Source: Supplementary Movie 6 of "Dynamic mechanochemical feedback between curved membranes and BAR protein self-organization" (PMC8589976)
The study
The authors examine, in experiments and models, how the membrane-binding BAR protein Amphiphysin interacts with lipid membranes of different starting shapes. The main system is cell-free: a fluorescent supported lipid bilayer on a thin, stretchable PDMS sheet, patterned with an electron microscopy grid. Inside each hexagon is a fluid bilayer; outside it is a lipid monolayer. In other experiments the sheet is stretched and released to make membrane protrusions before protein is added.

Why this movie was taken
It is a control in which the bilayer was not stretched. It is filmed before and after adding 0.25 µM fluorescent human Amphiphysin 1 to the buffer above. Left: fluorescent lipid (rhodamine-labelled; DOPC:DOPS:DOPA 3:2:1). Right: Amphiphysin labelled with Alexa Fluor 488, same field. Insets magnify the boxed regions (green, lipid; magenta, protein). Before any treatment, brighter spots in the lipid channel can be liposomes that have not fused. Spinning disk confocal, 60x objective; the printed clock runs from 1 s to 916 s over 216 frames. The injection time is not stated. Scale bar 5 µm.

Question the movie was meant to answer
What happens, if anything, to the lipid and protein signals of an unstretched bilayer when Amphiphysin is added at this concentration?

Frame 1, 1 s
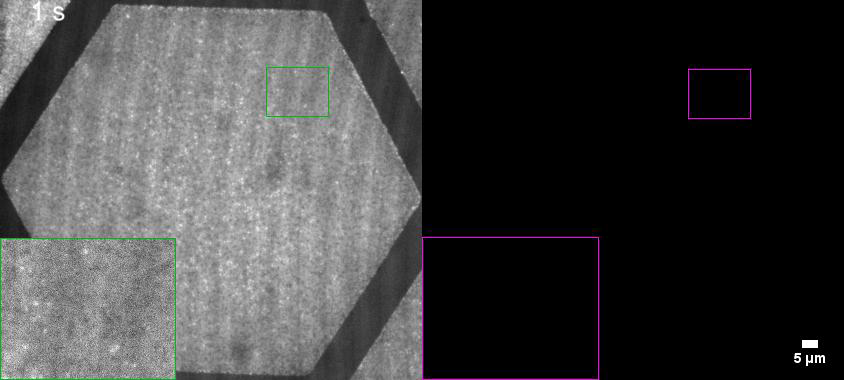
This is a reconstituted membrane with no cells: a fluid bilayer of DOPC, DOPS and DOPA fills each hexagon, adheres to PDMS and is bordered by a lipid monolayer. The DOPS and DOPA give it a negatively charged surface. Amphiphysin 1, known from other work as an endocytic N-BAR protein, forms crescent-shaped dimers whose positively charged concave face binds such lipids, while amphipathic helices insert shallowly into the facing leaflet. Sparse dimers can sense existing curvature; crowded ones can bend membrane and assemble into scaffolds on tubes. Because this bilayer was never stretched and released, it lacks the protrusions made by compression, so the control asks whether 0.25 µM protein binds and reshapes a nominally flat membrane, against the resistance of bending stiffness, tension and adhesion to the support.

At 1 s the membrane appears to be in its protein-free starting state. The bilayer is continuous and fairly even across the hexagon, brighter than the monolayer frame as expected for two labelled leaflets, and no tubes are resolved. Its small bright spots are probably unfused liposomes, which could offer Amphiphysin some ready-made curvature. The Amphiphysin channel is black throughout, including the close-up, so no bound protein is detectable; most likely it has not yet been injected.

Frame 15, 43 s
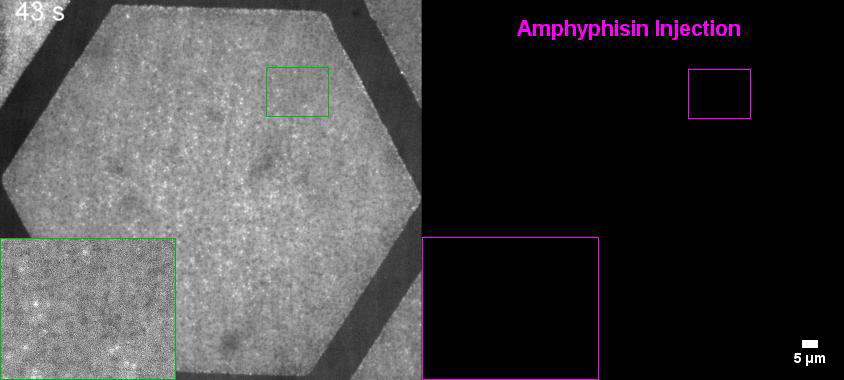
Amphiphysin is only now being added: the injection label appears between 37 and 43 s, which supports the earlier guess that the black protein channel meant no protein had been injected. That channel is still black at 43 s, so neither bound nor dissolved Amphiphysin is detectable at this display setting. The dimers probably have yet to reach the membrane in quantity, since delivery depends on mixing in the buffer before they can diffuse the last short distance and bind the DOPS- and DOPA-rich surface.

The preceding interval serves as the protein-free baseline. The bilayer remains continuous, its border with the monolayer holds, and no tubes or buds appear. Many bright spots persist in place, as expected for unfused liposomes stuck to the bilayer rather than freely diffusing lipid. The dim patches shift slightly together while these spots stay put, so they are probably optical shadows rather than membrane holes.

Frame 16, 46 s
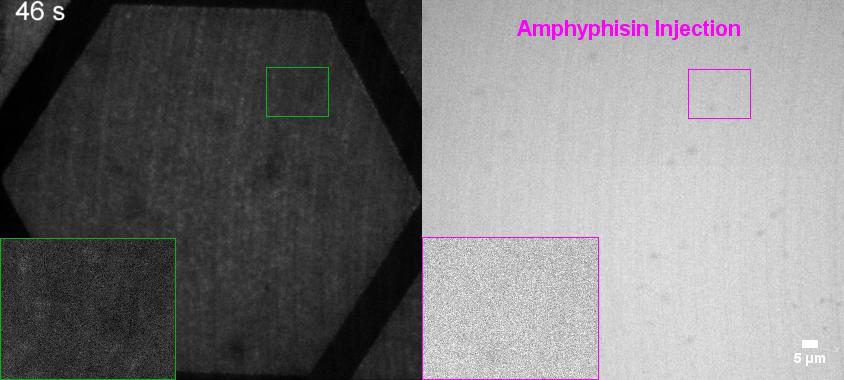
Amphiphysin has probably now reached the buffer above the membrane: its channel goes from black to bright within 3 s, fast enough for a delivered bolus rather than slow accumulation. The signal is nearly uniform, with no hexagon outline, puncta or tubes, so dissolved dimers are the simplest source. It need not all be labelled protein, because in the authors' 5 µM control, injected with unlabelled Amphiphysin, a flood also appears (there in the lipid channel). Even binding is not excluded, because the monolayer also presents charged headgroups to the buffer. Neither the bright signal nor its scattered dim patches reveal a scaffold or curvature-selective recruitment.

The bilayer remains continuous inside an intact hexagonal border. Its lipid signal drops abruptly to about a third, the monolayer darkens too and the liposome-like spots fade; a focus shift caused by injection would explain this better than lipid loss, although a change in illumination is possible. Neither dissolution nor reshaping of the membrane can be inferred yet. Recovery of lipid signal would support a transient disturbance, while persistent protein at the surface would support binding.

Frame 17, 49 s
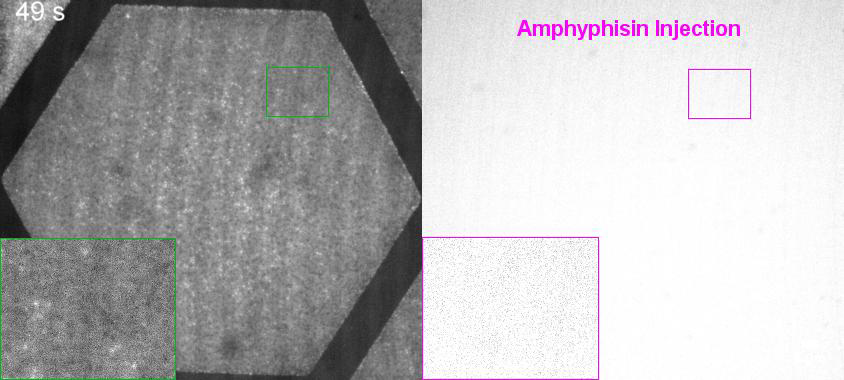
The membrane has come through the injection intact: within 3 s the lipid signal recovers in both bilayer and monolayer, and the small liposome-like spots reappear. Lost lipid could not return so evenly and so fast, so this supports the earlier reading of a transient optical disturbance, probably focus, rather than dissolution. The hexagonal border is unbroken and no tubes or buds are resolved.

Amphiphysin meanwhile climbs until its channel is almost saturated. Mixing is probably still raising the dimer concentration near the surface, and dimers may already be binding the charged headgroups; refocusing onto the membrane would also brighten any bound layer. These contributions cannot be separated here, because saturation would hide a hexagon outline or local enrichment, including any at the liposomes. Any binding so far has therefore not visibly reshaped the flat bilayer, though bending below optical resolution is not excluded.

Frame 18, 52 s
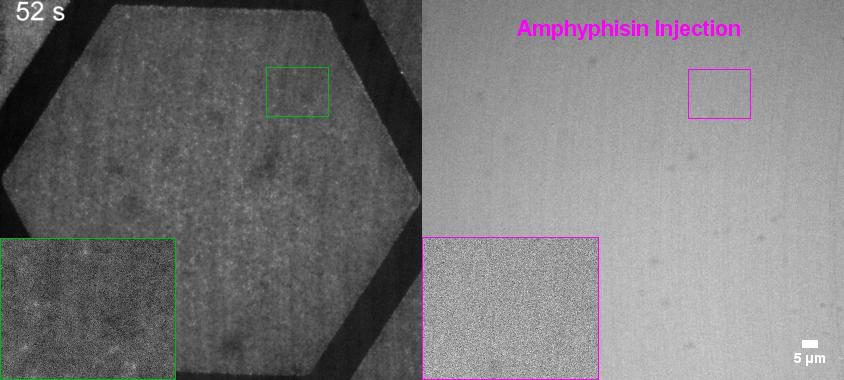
Amphiphysin's bright peak was brief. Within 3 s its signal falls from near saturation to an even, intermediate level, so the peak at 49 s cannot be read as steadily accumulating bound protein. Spreading and dilution of the injected bolus may contribute, but the bilayer and monolayer lipid signals dim at the same time. Unbinding dimers would not darken the lipid, so a shared focus or illumination change probably explains at least part of both losses. The lipid recovery noted at 49 s was therefore not the end of the injection disturbance.

With saturation gone, the protein channel still shows no hexagon outline and no bright puncta or tubes. Dimers are thus not detectably favouring the bilayer over the monolayer or gathering at the liposome-like spots, although a background of dissolved protein could hide a thin bound layer. The bilayer stays continuous within its unbroken border, with no resolved reshaping.

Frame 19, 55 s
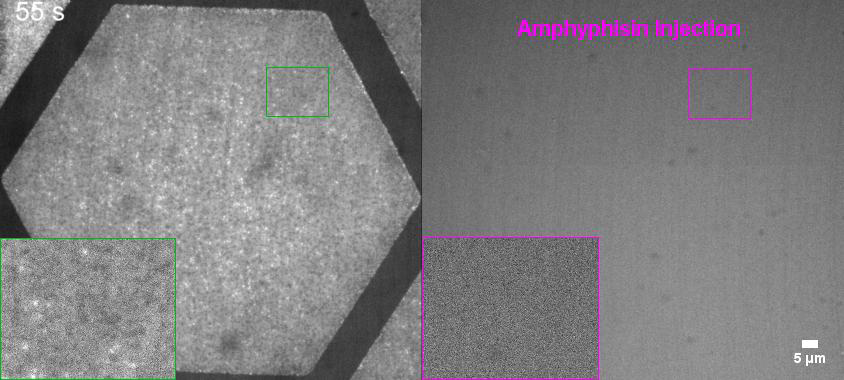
Amphiphysin is probably thinning out as the injected bolus mixes into the buffer: its signal falls again, to a dim grey, while the lipid signal of bilayer and monolayer rises. These opposite changes revise the previous note, because a shared loss of focus or light cannot explain the continuing protein decline, so dilution probably deserves more weight. A focal plane returning from the buffer to the membrane could also contribute, since it would sharpen the lipid and sample less dissolved protein.

Either way, a dominant layer of bound dimers should have brightened with the lipid, and it did not. Most of the Amphiphysin signal is therefore probably still in solution, although a sparse bound layer could be hidden within it. The protein channel shows no hexagon outline and no enrichment at the liposome-like spots, which reappear as the lipid recovers. The bilayer stays continuous, with its border intact and no resolved tubes or buds, so transient exposure to the bolus has not visibly reshaped it.

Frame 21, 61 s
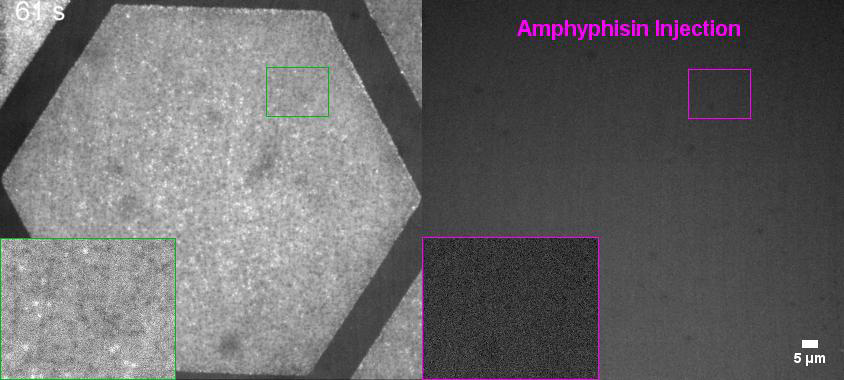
Amphiphysin probably continues to thin out near the membrane as the injected bolus mixes into the bulk buffer. Its signal falls steadily through 58 s to a dark grey at 61 s, while the lipid signal only wavers, dipping slightly at 58 s and ending a little higher, and the liposome-like spots stay sharp. With the membrane still in focus, loss of a non-membrane signal fits better than the focal shift considered at 55 s. That signal could be diluting protein or a passing background from the injection. Bleaching is a poor alternative, since moving buffer would replace bleached dimers.

The fading also tightens the limit on binding: any bound layer must fit within the small remaining signal. No hexagon outline or puncta emerge as the background drops, so no preference for bilayer or liposomes is detectable, though sparse, even binding remains possible. The slight slope in protein brightness ignores the hexagon border and is strongest toward the lower side, so it probably reflects incomplete mixing or uneven illumination. The bilayer remains continuous, without resolved tubes or buds.

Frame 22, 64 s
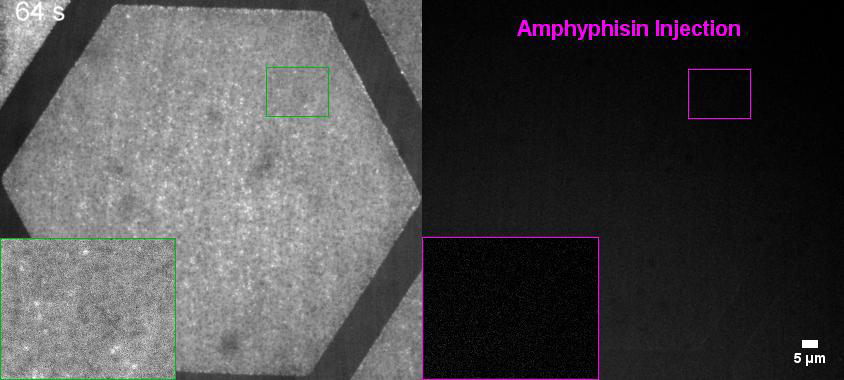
The diffuse Amphiphysin signal above the membrane has nearly left the detectable range: it drops from dark grey to almost black within 3 s, leaving only a faint slope that ignores the hexagon. This fall is as steep as or steeper than those before it, whereas a bolus dispersing toward its final dilution should fade ever more slowly. Dilution is therefore probably not the whole story, and a passing injection background or a shift in detector level may have ended too. Near-black need not mean protein-free, since 0.25 µM in a thin confocal section may lie close to the display floor.

The lipid signal dims by under a tenth, which could contribute to the protein drop but is too modest to explain it.

The lost background would have exposed a strong bound layer, yet no clear hexagon outline, puncta or tubes emerge. Few dimers therefore seem to have stayed on the membrane, though sparse binding could be invisible and slow accumulation could still follow. The bilayer and its liposome-like spots remain in place, without resolved reshaping.

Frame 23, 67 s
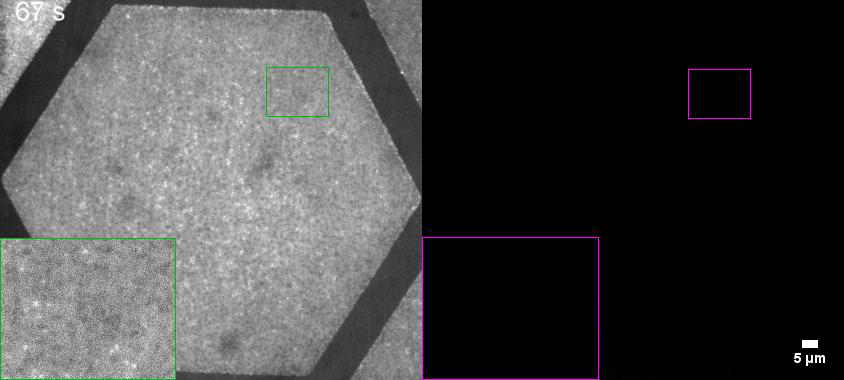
Amphiphysin near the membrane has now fallen below detection: the last faint, sloping haze disappears within 3 s, leaving its channel as black as before injection, and the injection label is gone too. Dispersal of the bolus probably contributed, but the fall did not level off as simple dilution should, so a passing injection background or a shift in detector level remains possible. The lipid signal and the sharpness of the liposome-like spots barely change, so loss of focus on the membrane is a poor explanation. Black here means below the display cutoff, not that the buffer is free of protein.

The flood has thus left no detectable bound layer on bilayer, monolayer or liposomes. Sparse dimers could still be bound below the cutoff, and binding from the dilute pool may simply be slow. With the background now out of view, any later signal that follows the hexagon or forms puncta would be much stronger evidence of binding. The bilayer stays continuous, with no resolved tubes or buds.

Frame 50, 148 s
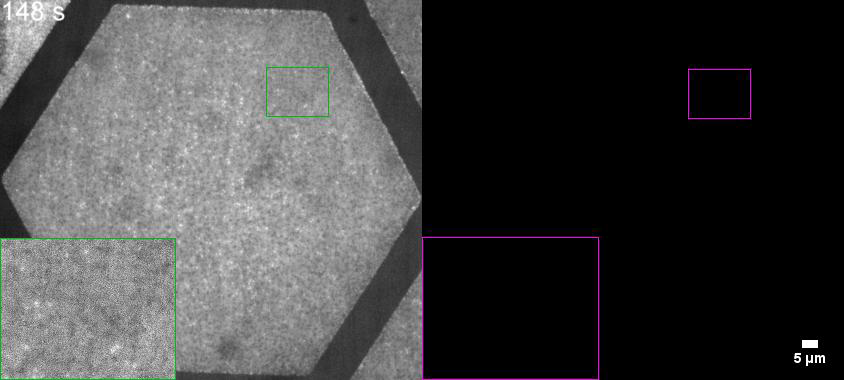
Amphiphysin shows no detectable build-up on the flat membrane over these 81 s. Its channel stays black throughout, with no hexagon outline and no puncta at the liposome-like spots. By 148 s the dimers have had about 100 s since delivery to reach the surface and bind, which weakens, but does not exclude, the earlier idea of slow accumulation from the dilute pool. The likeliest state is sparse, perhaps reversible binding below the display cutoff: the charged headgroups can attract dimers, but a flat bilayer held to its support gives their curved faces little matching shape, so there may be too few for them to crowd and bend it.

The bilayer also keeps its form. Its lipid signal dips and recovers without a lasting trend, so this is not lipid loss; many bright spots persist in place, the border with the monolayer holds, and no tubes or buds are resolved.

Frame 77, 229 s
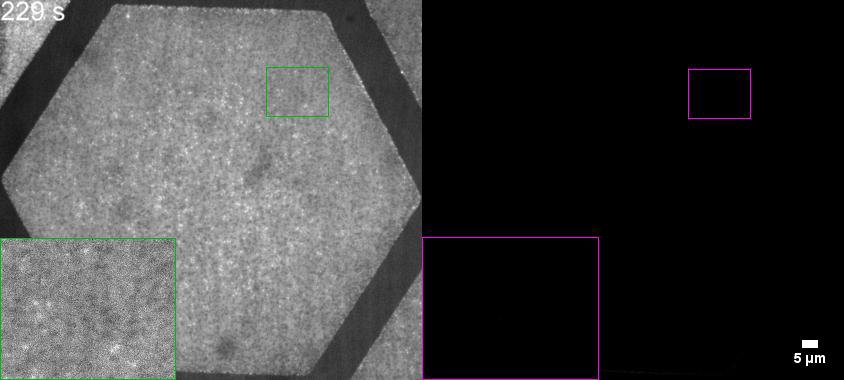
Amphiphysin may be starting to collect on the membrane. By 229 s its otherwise black channel shows a very faint line along the lower side of the hexagon, where the bilayer meets the monolayer; it flickers at the limit of detection from about 199 s and strengthens unevenly from 211 s. Unlike the earlier haze, this trace follows a membrane boundary, so it revives the slow accumulation from the dilute pool that the 148 s note considered less likely. The bilayer edge could favour binding through local curvature, lipid packing defects or trapped liposomes. Its confinement to the lower side needs no special biology: the injection haze was also brightest there, so this is probably just the first stretch of edge to cross the display cutoff. Dimers may therefore have been bound, unseen, for some time.

The bilayer interior shows no detectable protein and no tubes or buds. Its lipid signal fluctuates and recovers, including a marked dip around 184 s, with passing stripes that are probably uneven illumination rather than membrane folds.

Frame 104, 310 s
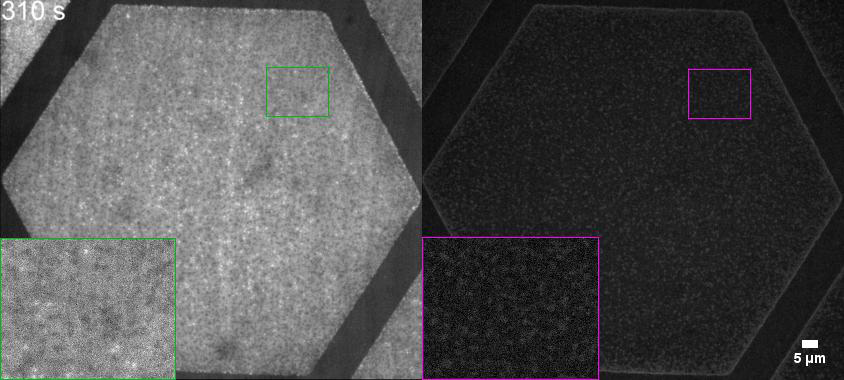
Amphiphysin is now binding the unstretched bilayer detectably. Its signal traces the whole hexagon faintly by 259 to 268 s, nearly vanishes by 280 s, then returns and strengthens through 310 s. Mass unbinding is unlikely, because the same pattern comes back; lipid was as bright or brighter when the protein first faded, so a shifting background or display cutoff fits better than focus. Part of the later rise is shared by the monolayer and is probably background too. The 148 s view that binding would stay sparse and invisible now looks wrong.

The dimers favour the bilayer over the darker monolayer, although both present charged headgroups. Probably the bilayer deforms and admits helices more easily than a monolayer held on PDMS. Protein is brightest along the bilayer edge, strengthening the 229 s hint of curvature or packing defects there. Many small puncta dot the interior, and they lie preferentially on fine dim spots in the lipid that were already present before injection, while avoiding the bright, liposome-like ones. Dimers therefore probably gather at small thin, defective or gap-like places, perhaps tiny bilayer edges themselves, rather than on liposomes.

The fine lipid mottling is slightly stronger than before binding, but no tubes appear.

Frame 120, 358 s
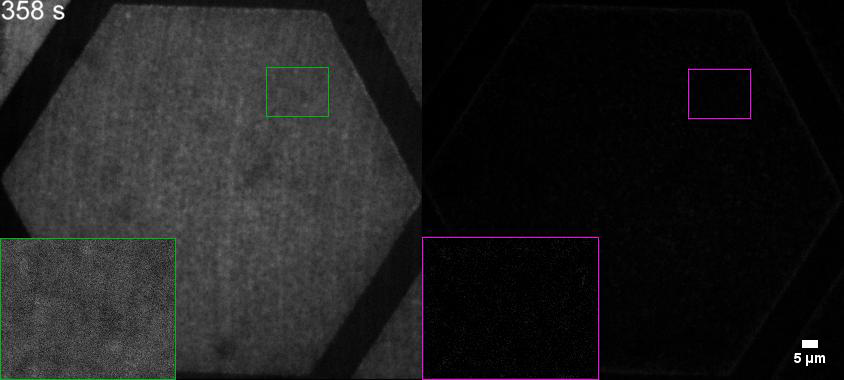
Amphiphysin on the bilayer resolves into discrete clusters. From 310 to 325 s its puncta sit in a diffuse haze that also covers the monolayer, so the haze is probably dissolved protein or changing detector background. By 334 s the haze has thinned and the puncta stand out more sharply, and by 343 s they dot an almost black interior. They hold their positions, still on the lipid's pre-existing dim spots, which suggests dimers held at small fixed sites in the membrane rather than freely diffusing ones. The haze means that the strengthening noted at 310 s should not be read entirely as bound protein.

The puncta look weaker once the haze drops between 334 and 337 s, and then stay level through 355 s. That single step fits weak puncta falling below the display cutoff, not gradual unbinding. At 358 s the lipid dims and blurs as the protein nearly vanishes, leaving a faint edge. This shared loss points to focus, not mass unbinding or membrane loss. No tubes are resolved.

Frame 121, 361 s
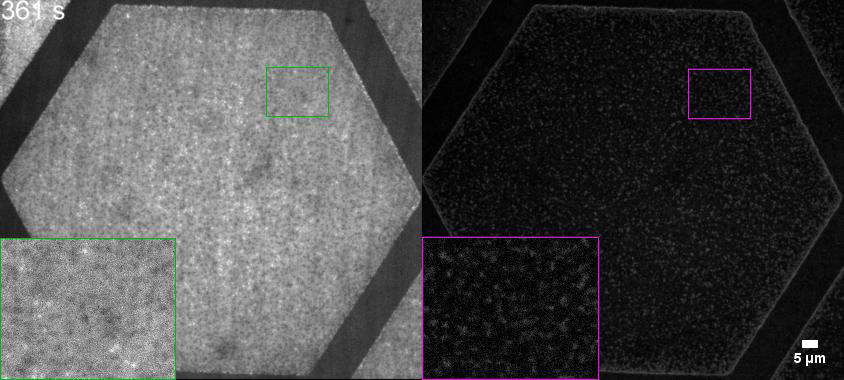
Amphiphysin was still bound to the bilayer through the dim moment at 358 s. Within 3 s its puncta and edge line return in the same places while the lipid signal brightens and sharpens, in both bilayer and monolayer. This supports a passing loss of focus or light rather than unbinding. Dimers could hardly leave and rebuild so dense a pattern that fast when the first detectable layer took minutes to form.

The clusters fill the bilayer fairly evenly, the stronger ones about two micrometres apart, and they also appear in neighbouring hexagons, while the monolayer shows no resolved puncta. Clustering is therefore a property of the whole bilayer, not only its edge. Almost none of the stronger puncta sit on the brightest lipid spots, which argues against unfused liposomes as the binding sites. They fall instead on fine dim spots, probably small defects or thin places where helices insert easily, or sites where the membrane bends below optical resolution. Self-gathering of dimers may add to this. No tubes are resolved.

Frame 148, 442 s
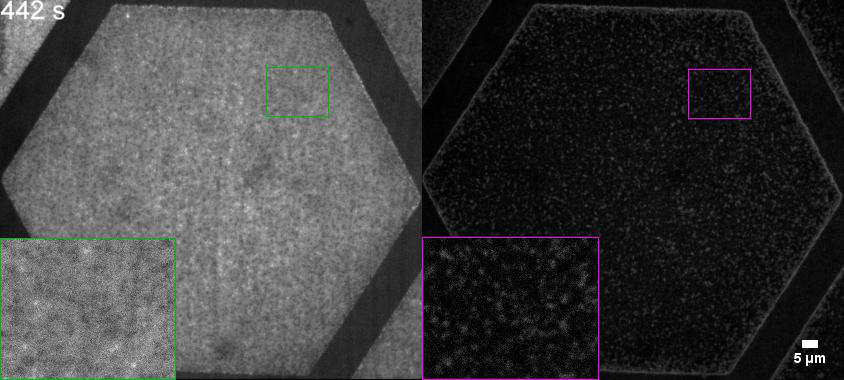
Amphiphysin stays bound in the same clusters and loads a little more protein onto them. The puncta gain roughly a fifth to a quarter in contrast by 388 to 424 s, then look weaker at 442 s as the lipid signal dims too, so changing focus or light explains that last dip better than unbinding. The edge line also looks somewhat stronger by 442 s, so dimers are probably still collecting there.

Most of the clusters, including a chain of puncta near one side of the close-up, remain in place for 81 s. Lipids in a fluid bilayer would typically diffuse many micrometres in that time, so the clusters are probably anchored. This supports the fixed, dim-lipid sites proposed at 361 s, where dimers may still assemble together. Individual dimers could exchange within a cluster unseen.

The lipid at the cluster sites is dimmer relative to its surroundings than before binding, while equally dim sites with little protein have changed less. Dimers could be displacing or shielding labelled lipid, or bending it slightly. The bilayer stays continuous, with no tubes.

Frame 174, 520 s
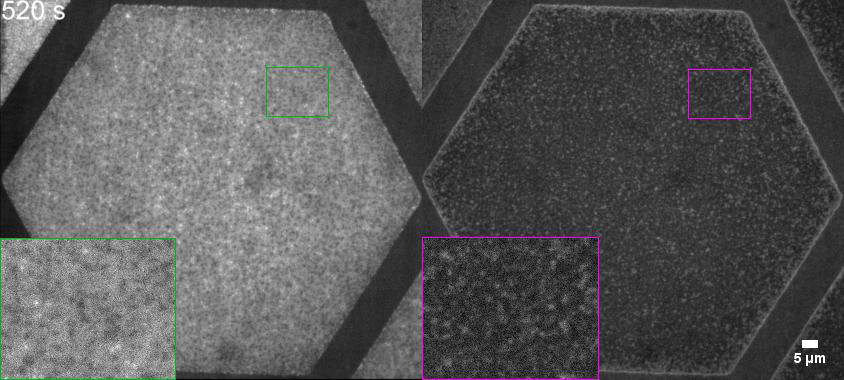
Amphiphysin is probably still loading slowly onto its existing clusters and the bilayer edge, but most of the brightening here is a haze. Between 442 and 472 s the monolayer and the bilayer interior rise together by more than 30 grey levels, so dissolved protein or detector background dominates. At 493 s the puncta stand about a tenth further above their surroundings than at 454 s, which is better evidence of modest loading. From 493 to 520 s the haze rises again while the puncta lose contrast, probably through softer focus.

Many puncta keep their places, including the chain in the close-up, which supports growth at anchored sites as dimers arrive from solution. The bright, liposome-like lipid spots, poorer in protein than average until now, no longer are, so dimers are starting to collect there too.

The bilayer's fine dark specks are clearer than earlier. They deepen most where Amphiphysin is clustered, so protein is probably displacing, shielding or thinning labelled lipid, or bending it below resolution; focus alone would not pick out those sites. The bilayer remains continuous, with no resolved tubes.

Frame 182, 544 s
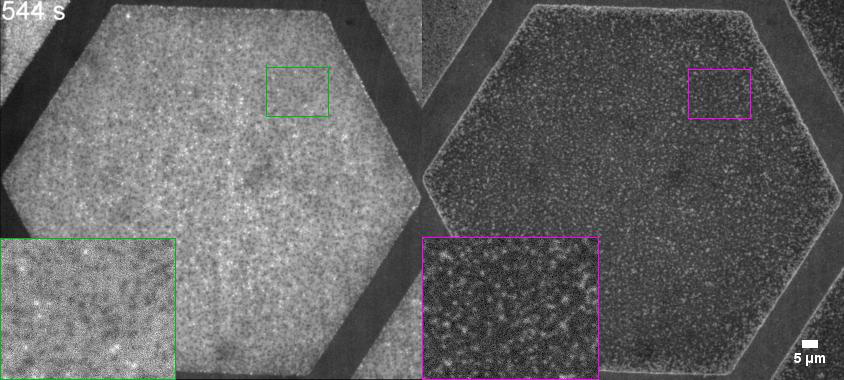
Amphiphysin remains clustered on the bilayer, and its clusters and edge line are more distinct by 544 s than at 520 s. The haze rises over the monolayer by as much as over the bilayer interior, so the overall brightening is no evidence of bound protein. The contrast of the puncta returns to slightly above its 493 s level, mostly between 529 and 532 s, when the lipid texture also sharpens. Refocusing thus probably explains much of the step, with modest continued loading beneath it. Many puncta keep their places in the close-up, again favouring anchored clusters, while the liposome-like lipid spots now carry slightly more protein than average.

The lipid, already dimmer at 526 s, dims sharply at 529 s in bilayer and monolayer, then recovers within 3 s. Protein does not fade with it, so a loss of lipid-channel illumination or detection fits better than membrane loss or unbinding.

The fine dark lipid specks stay clear from 532 to 544 s and tend to coincide with protein clusters. Protein displacing or shielding labelled lipid, or shallow local bending, remains possible. The bilayer is continuous, without resolved tubes.

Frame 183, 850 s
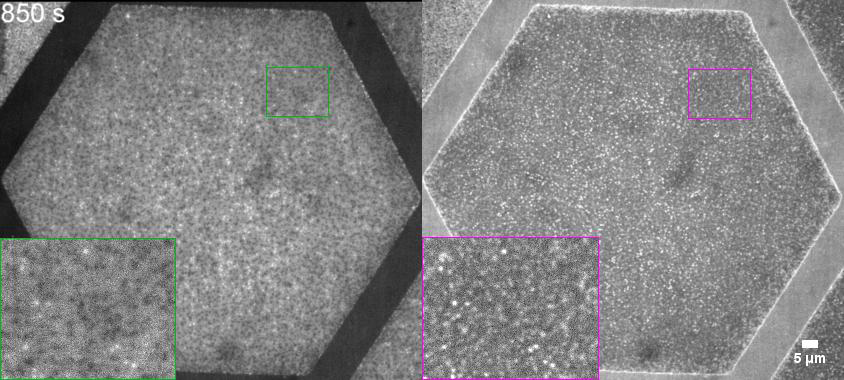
Amphiphysin has kept accumulating over these 306 s, and its pattern has changed. Bilayer, edge and monolayer are all much brighter, but the pattern is only partly conserved: fewer than half of the puncta still occupy earlier sites, whereas more than four-fifths held over earlier intervals of 80 to 100 s. The unrecorded gap hides how this happened, and illumination may differ across it.

The brightest puncta now sit mostly on the bright, liposome-like lipid spots, which were present before injection and which dimers avoided at first. Liposomes probably do recruit dimers, only later, perhaps once their curved surfaces load or the first sites fill; many weaker puncta still lack such a match. The old clusters on dim lipid remain, but stand out less.

The monolayer has changed most. It is now evenly bright, above the average bilayer interior, which reverses the bilayer preference noted at 310 s. Dissolved protein or detector background should brighten both alike, so part of it is probably bound. Perhaps helices insert between the monolayer's lipids, but a single leaflet on PDMS cannot bend into clusters; nonspecific adsorption is an alternative.

The lipid brightness is within its earlier range, its fine mottling is stronger, and no tubes are resolved.

